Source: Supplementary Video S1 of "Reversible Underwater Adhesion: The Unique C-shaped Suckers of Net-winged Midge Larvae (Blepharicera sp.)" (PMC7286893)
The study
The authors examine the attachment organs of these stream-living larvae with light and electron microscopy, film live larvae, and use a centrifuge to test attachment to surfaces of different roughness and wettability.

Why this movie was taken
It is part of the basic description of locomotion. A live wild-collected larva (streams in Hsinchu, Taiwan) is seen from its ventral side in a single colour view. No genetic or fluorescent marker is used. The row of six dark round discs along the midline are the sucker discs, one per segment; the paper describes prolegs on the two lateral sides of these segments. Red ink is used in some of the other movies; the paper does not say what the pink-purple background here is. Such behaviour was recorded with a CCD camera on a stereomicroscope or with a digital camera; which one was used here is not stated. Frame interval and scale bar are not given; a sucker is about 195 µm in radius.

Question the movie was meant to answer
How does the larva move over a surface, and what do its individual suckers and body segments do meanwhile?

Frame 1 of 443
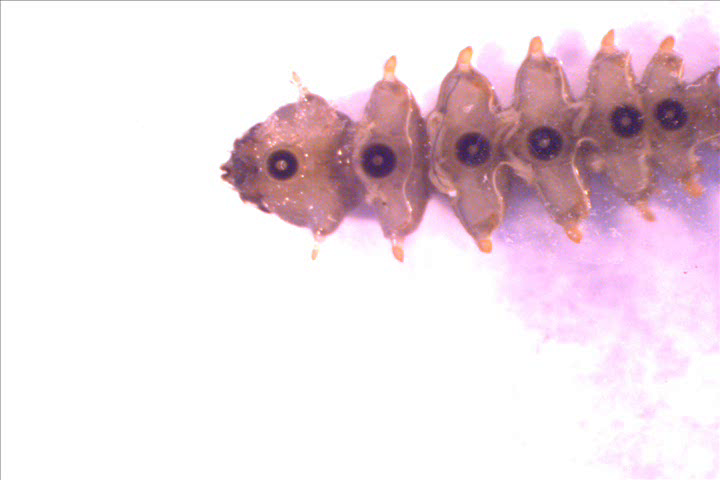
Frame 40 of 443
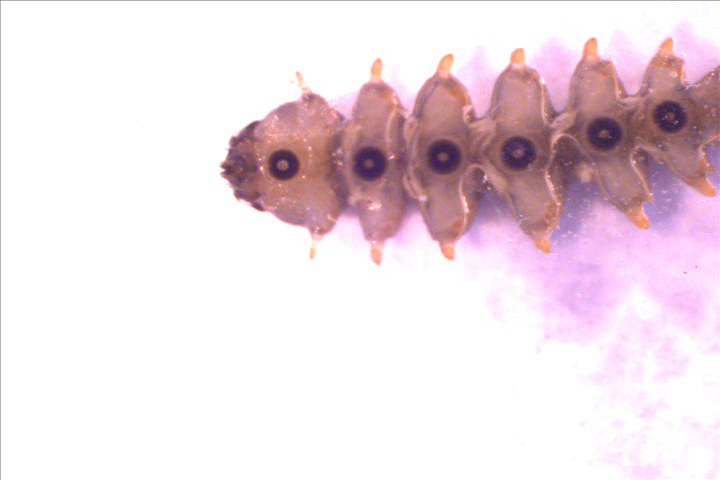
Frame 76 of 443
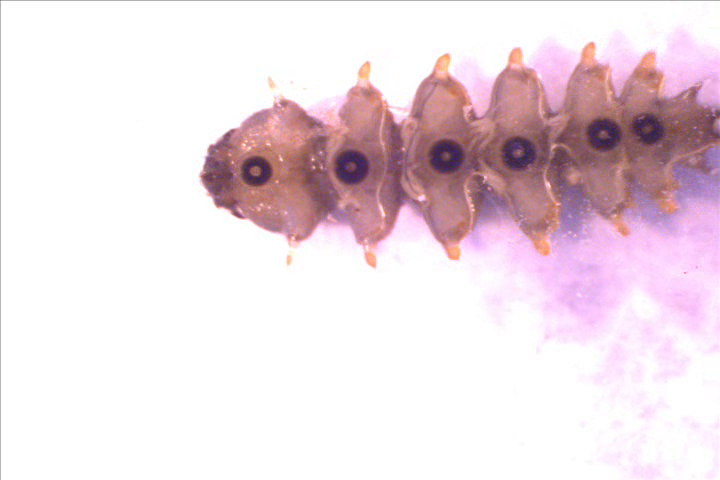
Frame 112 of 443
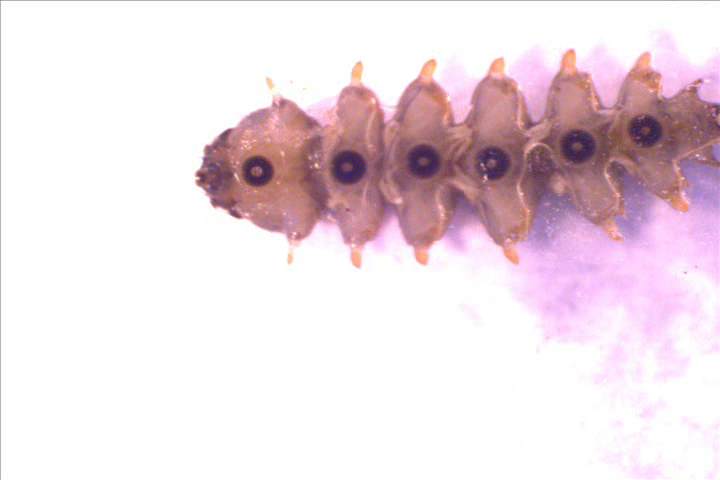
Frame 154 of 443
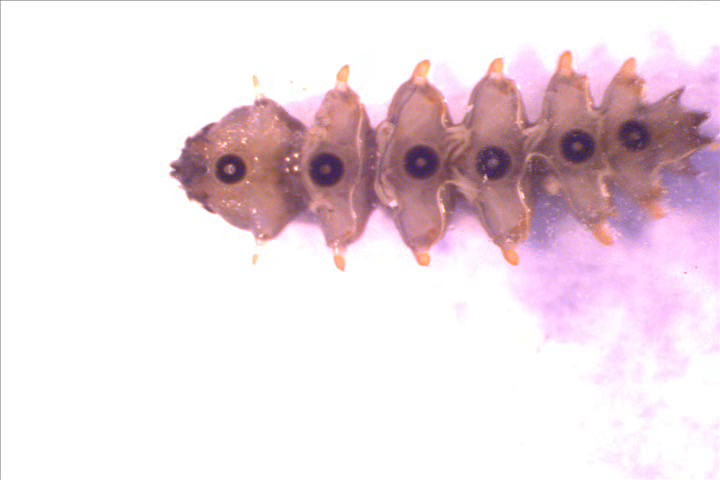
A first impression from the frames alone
Compact body length is restored each cycle; only the front step shrinks. By eye on the contact sheets, the first-to-sixth distance is nearly the same each time the sixth sucker settles (about 4.6 mm, scaled from the sucker radius, at frames 13, 89, 177, 265 and 366). The extended length after the front step falls slightly in the last two waves (frames 328, 442). Each pair also returns to about its own earlier spacing, although steps shrink from about 0.3 to 0.2 mm. This suggests that the front sucker sets stride length and the five followers simply restore a fixed spacing to the neighbour ahead, perhaps by stretch sensing or by a mechanical stop at full waist shortening. The notes describe shrinking steps but not this invariant. If correct, one front decision sets the next whole wave.

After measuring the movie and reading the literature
Steady crawling length, but front sucker not leading
A single crawling net-winged midge larva returns to almost the same length after each of five waves of sucker steps, but all six suckers shorten their steps as it slows and turns, and in the one wave where the order can be judged three of five follower suckers shortened before the front one did.

What cannot be tested comes first. There is one larva, five waves and no perturbation. No other movie of the paper shows repeated forward waves with all six suckers (0 of 4). Cause and mechanism are therefore open.

The larva crawls head first by passing single sucker steps from tail to head. I tracked six discs in 148 distinct pictures; the camera is still and tracking noise is a fraction of a pixel.

Steady length is confirmed at 5 of 5 settling times: 385-391 px, about 4.6 mm, with a small true dip at the last. Extended length falls from about 416 to 403 px. A near-constant length is expected, because its change per wave is the front step minus the next rear step.

'Only the front step shrinks' is wrong: all six suckers shorten, from about 25-29 to 16-22 px. Meanwhile the intervals between front steps lengthen from 81 to 114 file frames and the head starts to turn.

The front-leader rule predicts that the front step shortens first. There is one transition to judge. In the fourth wave 3 of 5 followers (suckers four, three and two) fell below their own earlier minimum while the preceding front step was still normal; the front shortened afterwards. This holds in all four step definitions. Suckers five and six did not clearly shorten in that wave. Evidence on the other side: in the fifth wave 4 of 5 followers matched the preceding front step within 1.5 px by plateau steps, though only 2 of 5 by edge-based steps. Correlation with the previous front step is high but no better than with the neighbour behind, and mostly vanishes once a time trend is removed. Shared slowing and turning is the simpler account, but weak coupling is not excluded.

Spacing is only partly restored. Extended spacing stays within 4 px in 3 of 5 pairs and minimum spacing in 3 of 5, not the same three. The minimum of the pair between suckers two and three rises from 70 to 80 px, so a hard stop cannot govern all pairs; for the three rear pairs it remains possible. My first pass said extended spacing was steadier in four of five pairs; direct readings do not support that.

The paper describes forward movement and numbers of attached suckers; the passages and figures I read do not measure steps or spacing. Drosophila work already describes segment maxima and minima in tail-to-head crawling. Frutiger's 1998 gait study was not available. What remains is a set of numbers for an ordinary gait in one larva.

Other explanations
1) Front sucker sets the next wave (about 12%). For: fifth-wave match above; raw correlation of s2-s5 steps with the previous front step 0.65-0.81. Against: correlation with the neighbour behind is as high (0.79-0.82); with a linear time trend removed the front falls to 0.12-0.27 and with a quadratic to -0.08 to -0.18 (n=12-16, non-independent); 3 of 5 followers shortened first in the fourth wave.
2) Wave-to-wave hand-on from the neighbour behind (about 10%, may overlap the best reading). For: correlation 0.26-0.49 after a linear trend, the highest of three sources in 3 of 4 definitions. Against: -0.02 to 0.42 after a quadratic trend.
3) Mechanical stop or fixed closing target. As a rule for all pairs about 5%; for the three rear pairs not excluded (about 30%). For: minima of d34, d45, d56 stay within 3.5, 3.5 and 2.1 px. Against: d23 minimum rises 70.2 to 80.0 and d12 67.3 to 74.7, so 2 of 5 pairs stop short. The correlation of minimum with follower step (-0.57 to -1.00) is partly arithmetic.
4) Active stretch-sensing correction: cannot tell. The observed pairing of front and rear steps gives the smallest length range (4.7 px), but 6 of 24 orderings tie.
5) Drift, splice or tracking error (under 2%): checks.

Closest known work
Nearest opened: PMC9199175 (passages), Drosophila larval crawling with tail-to-head waves, stride length and maximum and minimum segment lengths. Same: each segment cycles between a long and a short length. Differs: no suckers, and the passages read do not treat step-by-step shrinkage. Left as new: sucker-by-sucker step and spacing numbers for one Blepharicera larva.
PMC3616270 (passages): waves without sensory feedback, improved by modelled stretch feedback; mechanism only.
PMC8565926 (passages): suction organs of related larvae; no step rule found; cites Frutiger 1998, 'Walking on suckers', the likeliest prior gait description, which I could not open, so priority is unresolved.
PMC12015574 (opened, no match) and PMC8411537 (passages): no such rule found.

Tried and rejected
Four step definitions (edge, offset edge, plateau, landing-to-landing): the early shortening of s4, s3 and s2 in the fourth wave holds in all four, but the fifth-wave comparison does not agree between them. Regression on front, ahead and behind: not separable. Axial steps give front values of 15.5 and 16.0 because the head turned; straight-line values used. My earlier statement that extended spacing is steadier in four of five pairs is withdrawn as measure-dependent. Permutation of rear steps: no power with four waves. MOESM3 as a repeat: unsuitable.

